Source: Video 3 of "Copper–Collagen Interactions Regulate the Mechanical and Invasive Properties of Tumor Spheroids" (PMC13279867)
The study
The authors grow human glioblastoma cells (U251-MG) in a type I collagen hydrogel (6 mg/mL) inside a microfluidic chip, where single cells develop into 3D spheroids. Copper chloride is dissolved in the medium fed through side channels, from the start or from day 6, to test how copper affects spheroid growth and invasion.

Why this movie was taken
It belongs to a live-imaging set comparing untreated spheroids with copper-treated ones after 9 days of treatment. This one is cited as a copper condition, most likely copper from day 0 at 0.025 or 0.01 mg/mL; no label in the frames gives the dose, and the file numbering leaves some doubt. Brightfield, 40X, no fluorescent marker; single panel. Several spheroids are in view, some out of focus. Methods state one image every 20 min for 12 h, but a figure legend using extracts says 2 min between images, and this file has 22 frames, so its exact timing is uncertain. Scale bar 20 µm.

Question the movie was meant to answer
How do the protrusions at the spheroid edge behave over time under copper, in length and persistence?

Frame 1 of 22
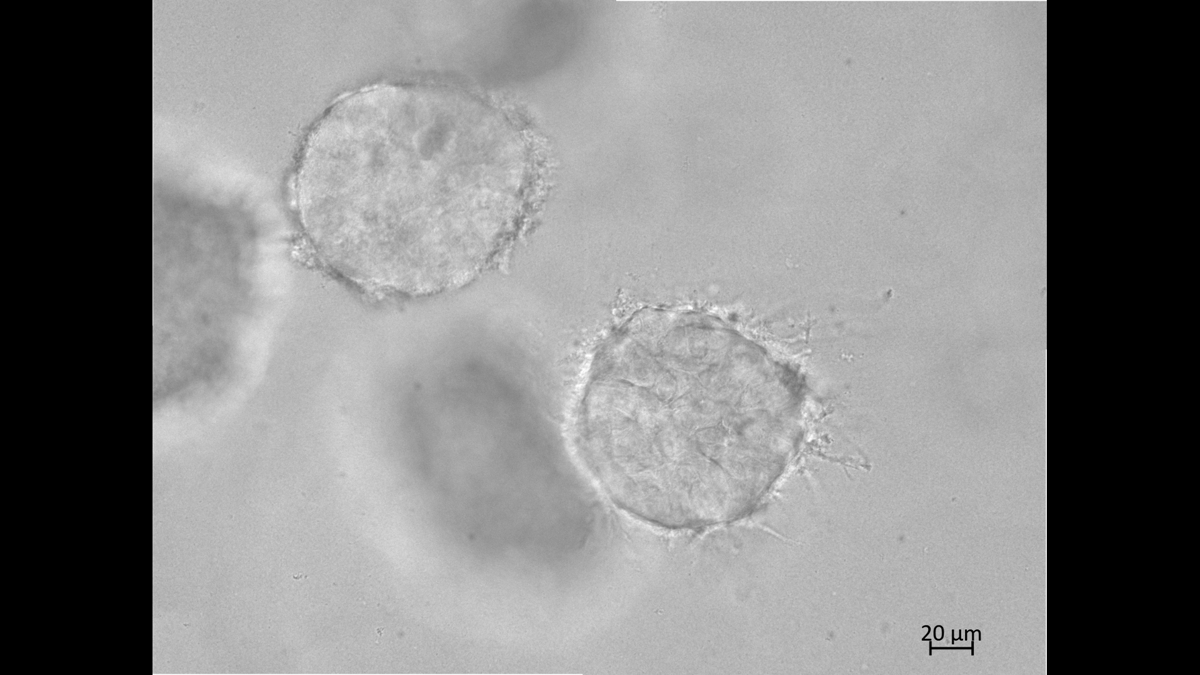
Glioblastoma cells have grown, probably each from a single founder, into compact multicellular balls about 110 µm across inside dense type I collagen. Cells within each ball hold to one another, while those at the rim face the matrix and test it with thin, presumably actin-based protrusions. In other work on cells in collagen, such extensions grip fibres through integrins, pull on them and, with local proteolysis, open paths for invasion; they normally extend and retract over minutes to hours. The movie asks whether rim cells under long copper exposure, a probable but unlabelled condition here, still make protrusions, how far these reach and how long they last. Copper could act either way, since cells need it for enzymes such as lysyl oxidase and for some kinase signalling, yet excess is toxic.

At the start, both in-focus spheroids are rounded and cohesive, and no cell has clearly left either one. They differ at the rim. The lower spheroid sends slender, sometimes branched processes into the gel, the longest about 30 µm and concentrated on the side away from its neighbours, and cell outlines show across its surface. The upper one carries only a short, ruffled fringe, patchy around its edge, which could be stubby protrusions, blebs or shed material; motion should help separate these.

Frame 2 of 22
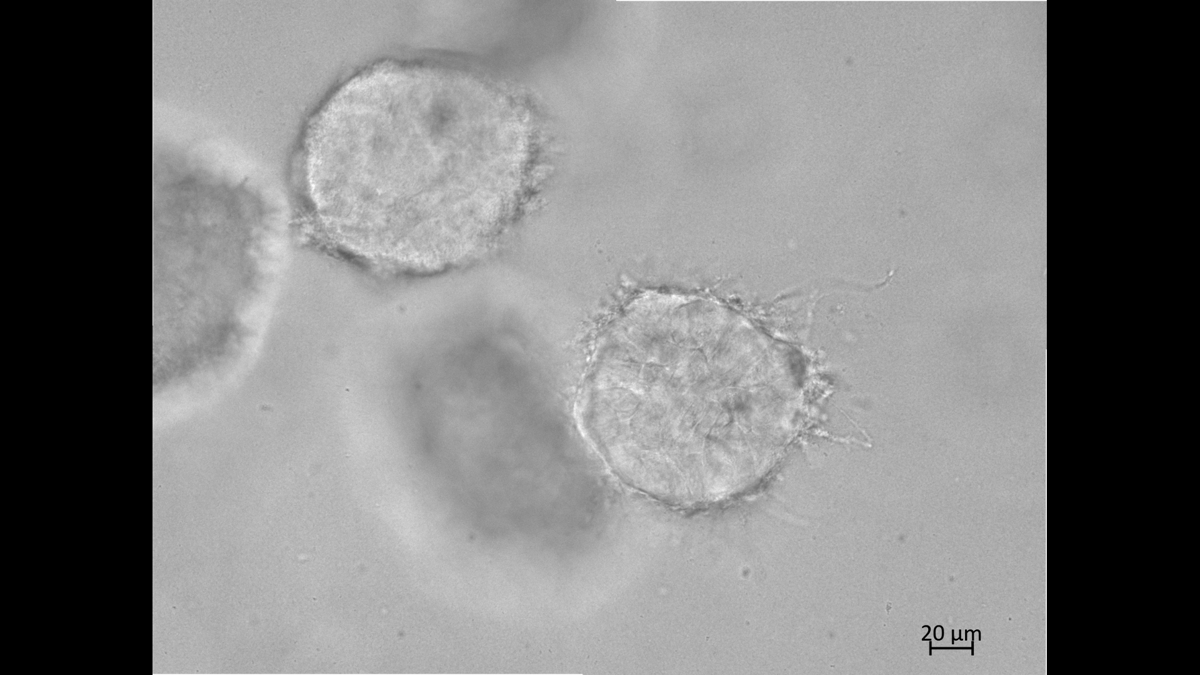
The rim cells of the lower spheroid keep their long processes through this interval, and one reaches further into the collagen than I first judged. A thin, curved process now shows on the side away from the neighbours, ending about 55–60 µm from the spheroid body, so the earlier 30 µm maximum was too low. It probably did not grow in one step: a small dark body already sat where its tip now lies, once the common shift of all the spheroids is allowed for, and the focal plane has changed. The forked process lower on the same side also keeps its length and shape. Such stability would fit extensions anchored to collagen fibres, though adhesion is not visible here.

Both spheroids stay the same size and cohesive, with no cell leaving. The upper one keeps its short fringe, and the neighbour coming into better focus also bears short spikes, so protrusive rims are not confined to one spheroid.

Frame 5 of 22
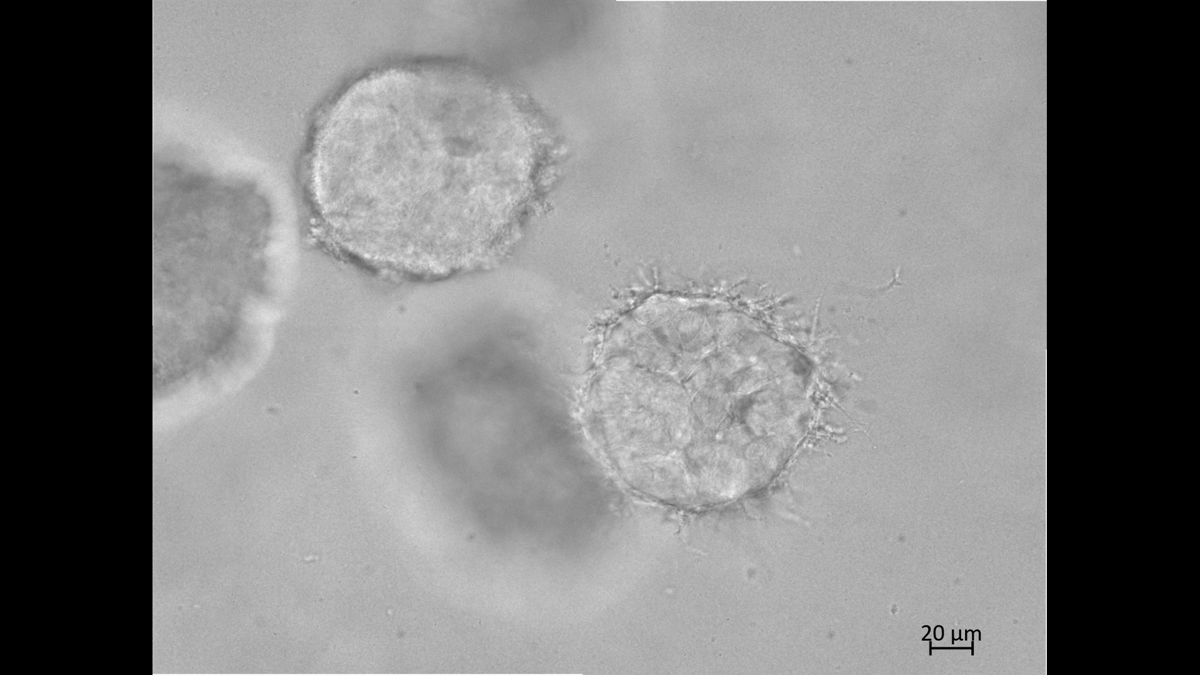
The rim cells of the lower spheroid withdraw one long protrusion while holding another at its tip. The forked process on the side away from the neighbours is really two processes meeting at one point in the gel. Its lower arm, about 30 µm long at frame 3, thins at frame 4 and ends about 15 µm out at frame 5. Its upper arm survives as a fine thread to the old meeting point, where a small dot stays behind. Particles and threads beside it remain sharp, so this is retraction rather than defocus, and the thread and dot suggest the tip was stuck to collagen and let go last.

The longest process keeps its tip at nearly the same place, now visibly forked, while the part of its shaft nearest the spheroid fades and only the last 15 µm or so stays clear. Beneath it a straight process of 22–28 µm still rises from the rim, and in the earlier frames its end met that shaft. The shaft may be parting or sinking out of the plane. Short, branched spikes stand out around much of the upper rim, which refocusing after the first frame partly explains. The upper spheroid's fringe stays short and attached, and neither spheroid releases a cell.

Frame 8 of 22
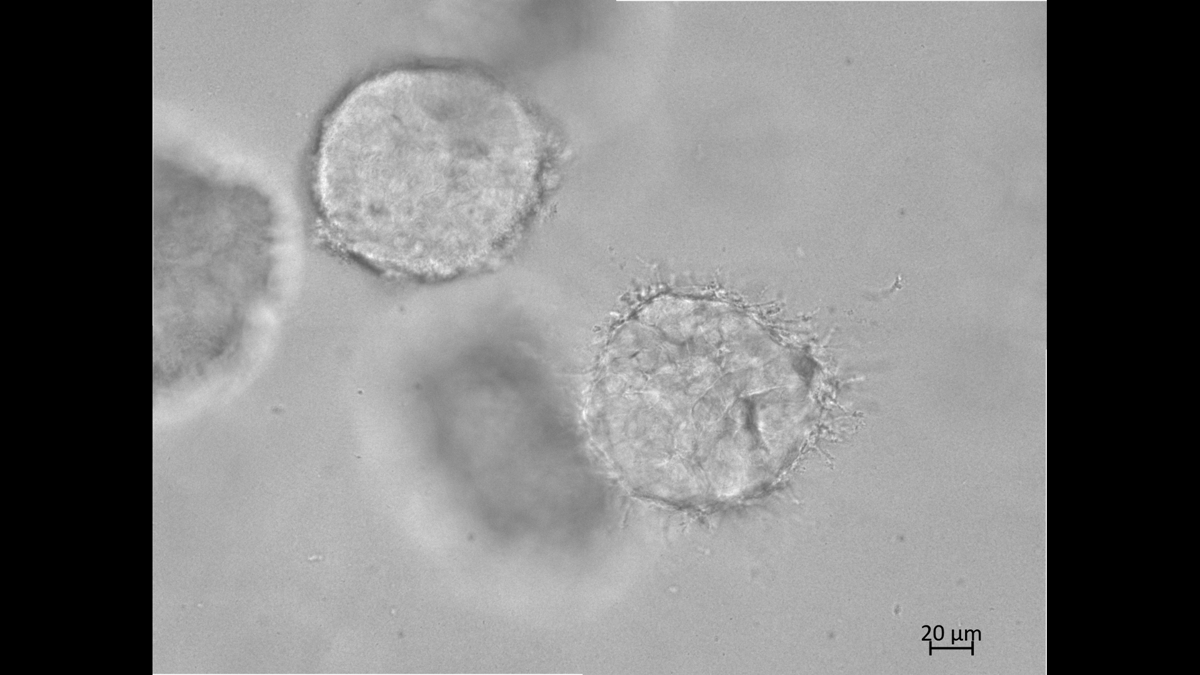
The lower spheroid's rim cells retract a second long process while rebuilding short ones beside it. The straight process that had risen toward the long curved shaft is still about 21 µm long at frame 6, but only about 10 µm from frame 7 onward. Gel particles next to it keep their sharpness, so its cell has probably pulled it in. Lower on the same flank the old thread also shortens, and fresh branched spikes reach about 15–20 µm where it had been. In other cancer spheroids in collagen, long protrusions likewise extend and retract by turns (PMC10605924).

The longest process still holds its tip about 50 µm out. The tip's open fork becomes more compact and only the last 15 µm of shaft is traceable, leaving a gap to the spheroid, so connection to a cell is no longer shown in this plane.

Inside this spheroid, a dark crease between cells lengthens to about 20–25 µm and nearby outlines shift. Focus in the surrounding gel is steady, so cells are probably rearranging there. The upper spheroid's short fringe persists with little net change. Both spheroids stay cohesive, so protrusive activity still is not becoming cell escape.

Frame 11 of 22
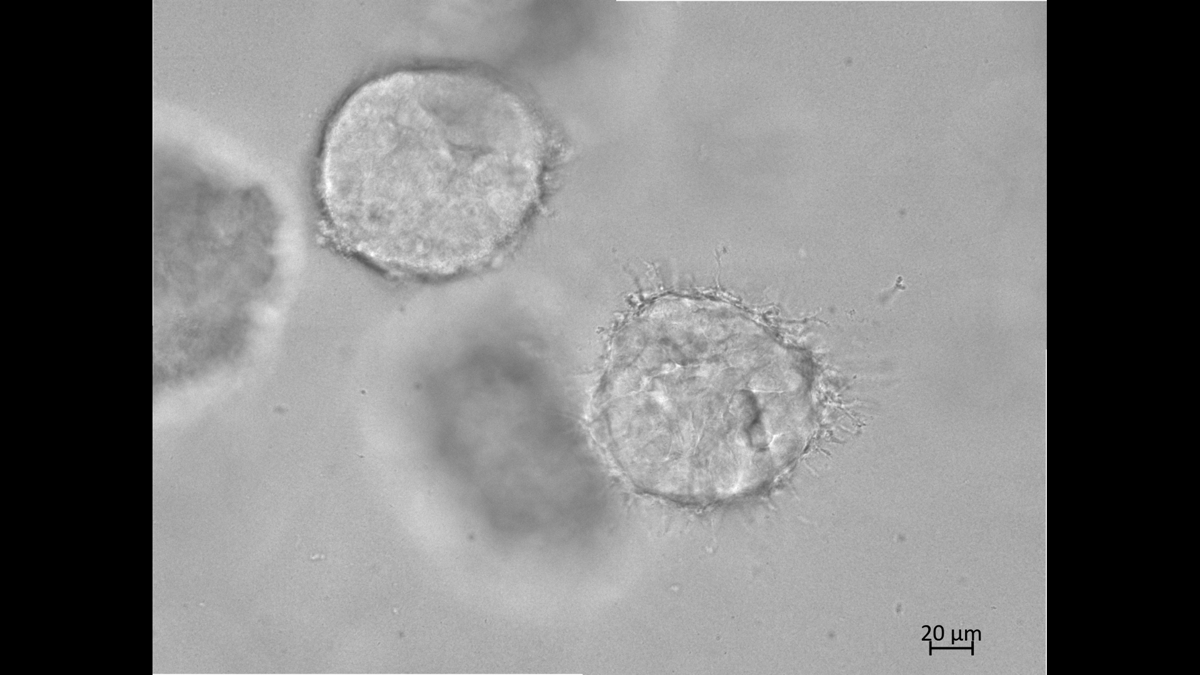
The lower spheroid's rim cells now extend a new probe into the collagen, and its growth can be followed step by step. On the upper rim a spike about 5 µm long before this interval and 10 µm at frame 8 reaches about 16 µm at frame 9 and 20 µm at frame 10, then holds at frame 11. Its tip is branched and knobbed as it advances. Nearby gel particles stay equally sharp, so this is true outgrowth, probably driven by actin assembly. Beside it an older branched process keeps its reach of about 15 µm, so growing and standing protrusions share one stretch of rim. Faint straight streaks on the outer flank reach 35–40 µm and could be out-of-focus processes or aligned collagen. The distant tip stays in place, with only its last 10–15 µm traceable.

Cells inside both spheroids also seem to shift. The lower one's narrow crease becomes a rounded, lobed contour, while in the upper one a crease sharpens step by step beside a darker hollow. With focus near the rim almost steady, rearrangement at cell borders is the likelier cause, though single planes cannot prove it. The upper spheroid's rim stays short-fringed, and neither spheroid sheds a cell: internal remodelling and probing continue without escape.

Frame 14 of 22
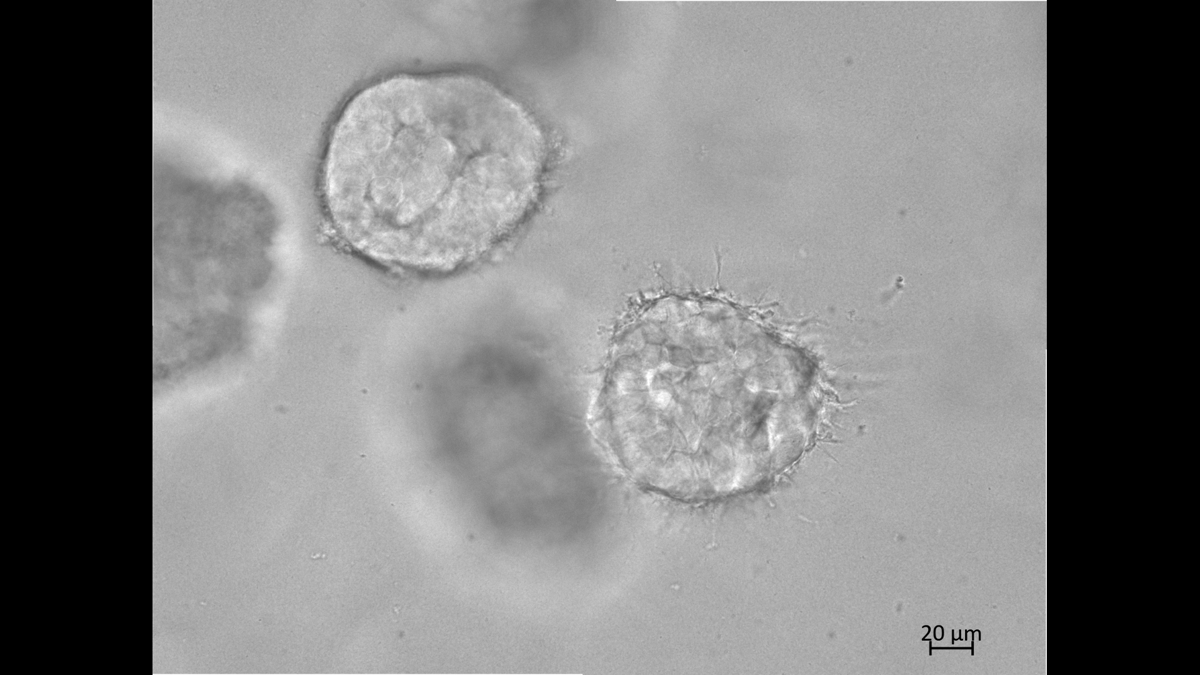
Cells deep in the upper spheroid now stand out as a distinct group. The earlier crease is joined by new boundaries, step by step, until a lobed contour encloses rounded cells in a patch roughly 40 by 50 µm, and the spheroid's outline flattens slightly above it. Local loosening of contacts, contraction or a collapsing hollow could do this. In the lower spheroid cell outlines sharpen as its own lobed contour turns into a dark patch. Gel particles beside it sharpen only slightly, so the focal change is small and probably does not explain the whole rearrangement.

At the lower spheroid's rim, the recent upper spike grows a little more, to about 23 µm, and loses its branched tip, becoming a single straight shaft. Its neighbour keeps its reach of about 14 µm while shedding side branches in the same way, so both probes are simplifying rather than failing. On the outer flank the branched tuft thins, and a small dark body remains exactly where one branch ended; the branch probably retracted and left part of its tip behind, since spikes around it stay sharp. Faint straight streaks there now reach about 45 µm. The upper spheroid's rim stays short-fringed, and no cell escapes.

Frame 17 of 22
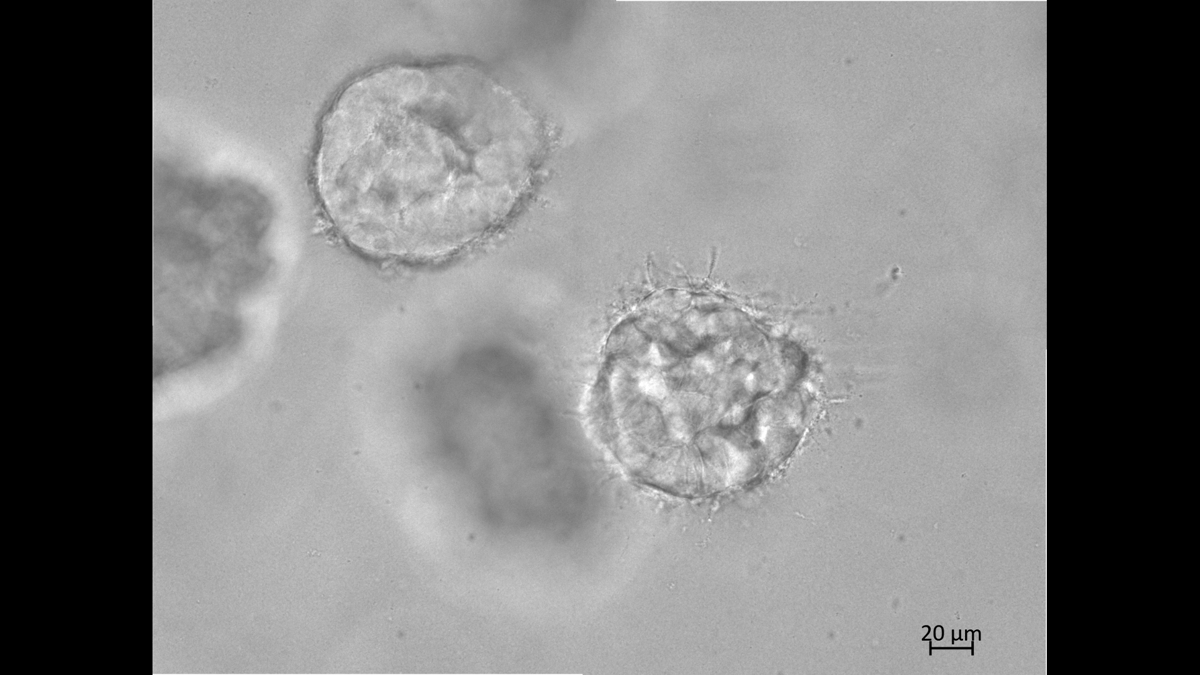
Cells inside both spheroids rearrange, while the rim probes hold or shorten slightly. In the upper spheroid the same rounded group stays in place: its border becomes a smooth curve on one side, then a ragged dark cleft about 45 µm long, as if contacts on that side were loosening. In the lower one, fine cell outlines give way to coarse bright and dark patches, first on the outer flank and then across the middle. The focal plane is drifting, but toward that of the first frame: gel particles last sharp then come back into view. Both spheroids looked even inside in that earlier plane, so much of this change is real. Contracting cells or widening gaps could do it, and copper stress is possible but untested here.

On the lower spheroid's upper rim, the established spike shortens a little to about 17 µm and stays straight, making it a persistent protrusion. Beside it, the neighbour keeps its reach of roughly 15 µm and only changes shape, so it is maintained rather than newly extended. On the underside, a thin process already faint before this interval keeps a length of about 20 µm, with its end bent sideways. The outer flank's apparent loss of branches is not reliable evidence of retraction. The upper spheroid's fringe stays short, and no cell escapes.

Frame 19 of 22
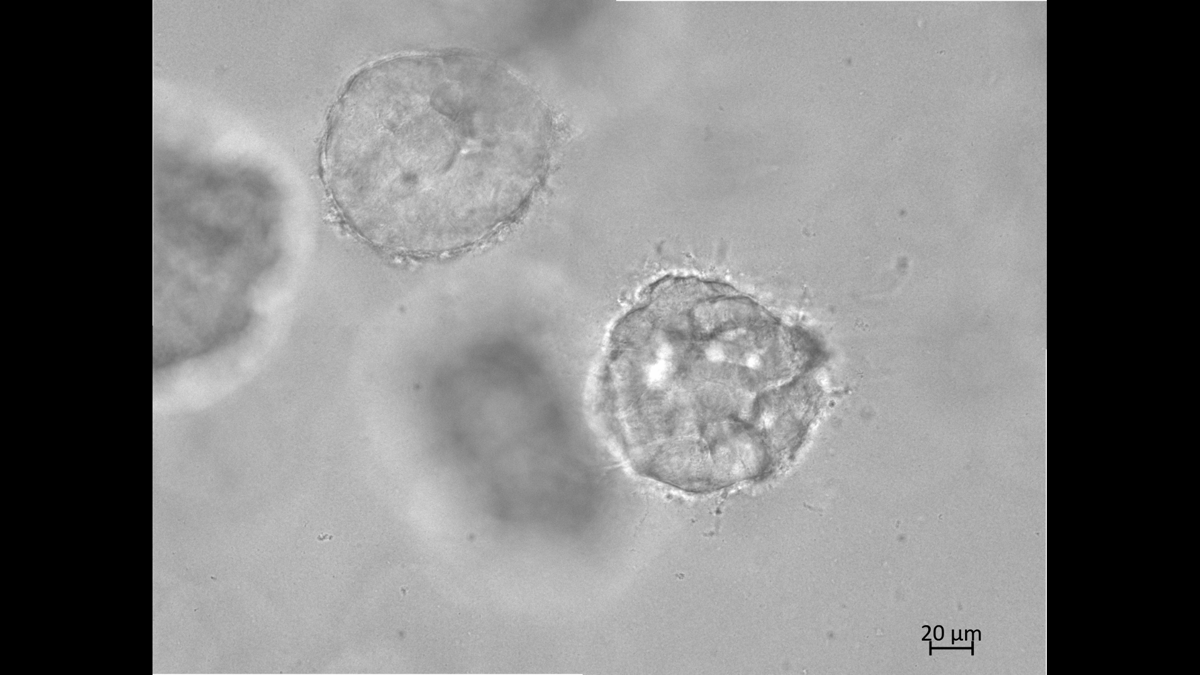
The cells of the lower spheroid now form larger lobes while staying joined. The dark crease on its outer flank resolves first into a wavy boundary and then into a jagged groove running inward about 35 µm, and the dark patch that has sat on this rim since the start now forms a corner of the outline. Because the crease was already deepening at this site, the groove probably continues a real fold, through uneven contraction or shifting cell contacts, though a deeper or shallower view now changes its look. In the upper spheroid the ragged cleft shrinks to a short curved boundary beside a rounded body, but the focal plane is leaving it, so closure of the gap is not shown. None of this is specific evidence of copper damage.

At the lower spheroid's upper rim, the established spike and its neighbour blur in place, as does the distant tip; gel particles blur with them, so this is defocus rather than coordinated retraction. A faint line now curves back from below that tip toward the spheroid, perhaps its shaft at another depth. On the underside, the thin, beaded process keeps its length of about 20 µm and its bent end and merely comes into sharper contrast, so it is a persistent protrusion, not a new one. Neither spheroid releases a cell.

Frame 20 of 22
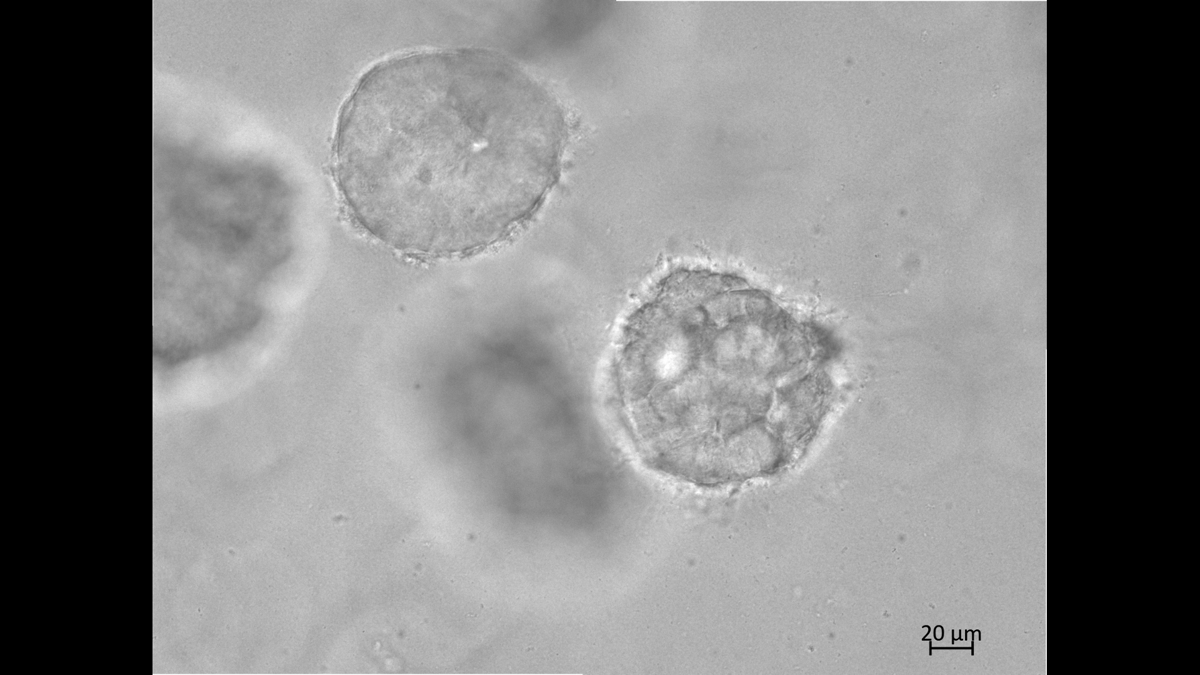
The lower spheroid's cells stay joined in the large lobes seen last time. The groove on its outer flank keeps its position between the same lobes, as does the boundary around the lobe near the underside, although both now look softer and brighter-edged. Because they survive another focal change, they are probably real folds or borders between cell groups, perhaps held by uneven contraction. The bright patches between them are less trustworthy: one remains, while two smaller ones blur into a broad pale area. In the upper spheroid the short curved boundary is reduced to a small bright spot; the plane has moved away, so this does not tell whether the cleft has closed.

The rim does not show clear retraction. The beaded underside process, until now steady, fades to a faint blur together with the spikes elsewhere, so defocus is likely. Short stubs remain along the upper rim. Both spheroids keep their size, and no cell leaves.

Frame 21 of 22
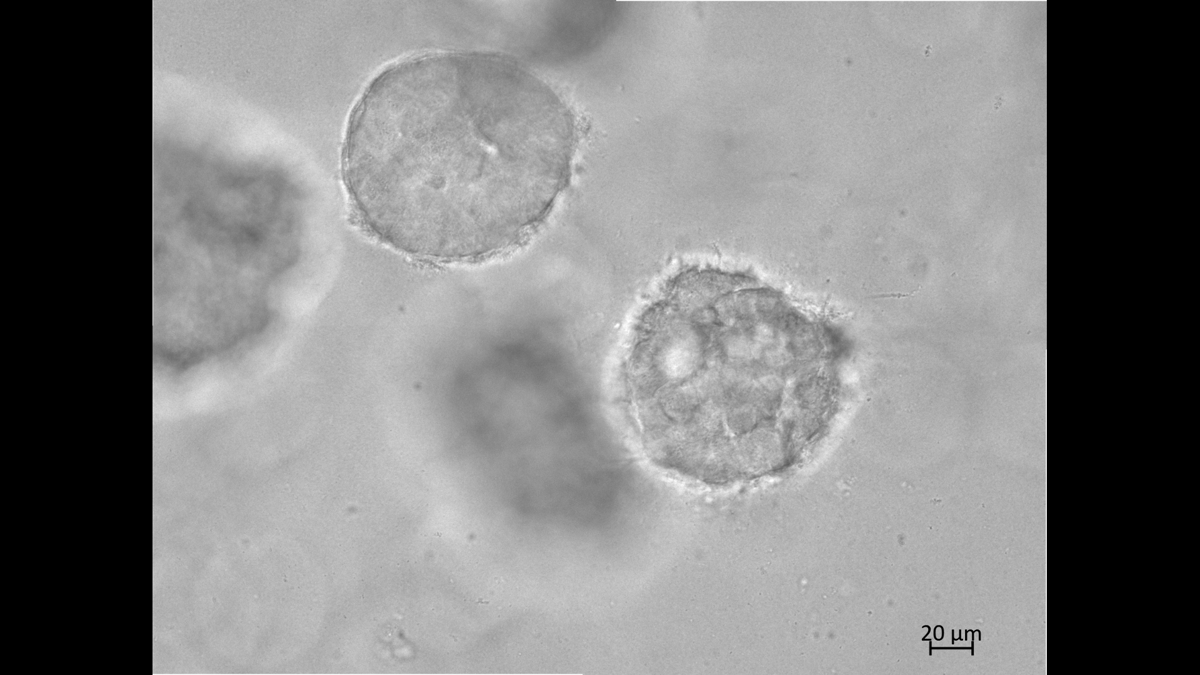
The lower spheroid's cells remain one cohesive mass, and their lobed arrangement again looks partly different without clear proof of movement. The outer-flank groove softens into a pale, broken band beside a rounded, granular lobe. The border around the underside lobe loses its continuous curve, although the lobe itself is still recognizable. Cell groups probably keep these positions while the plane of view through them changes, so I would not call this contacts opening or lobes fusing. The upper spheroid supports that caution: its reduced boundary returns as a short crease, so its cells had not sealed a gap.

At the rim, a small branched spike on the lower spheroid's upper edge keeps its place and its reach of roughly 12 µm, evidence of short-term persistence. Fine hairs on the side facing the neighbour become clearer, possibly through focus. Beyond the outer flank, a faint trace sharpens into a straight strand about 20 µm long. Its outer end turns up toward the distant tip, now only a blur, so it may be a stretch of the same long process lying at another depth, though a collagen strand is not excluded. No cell escapes.

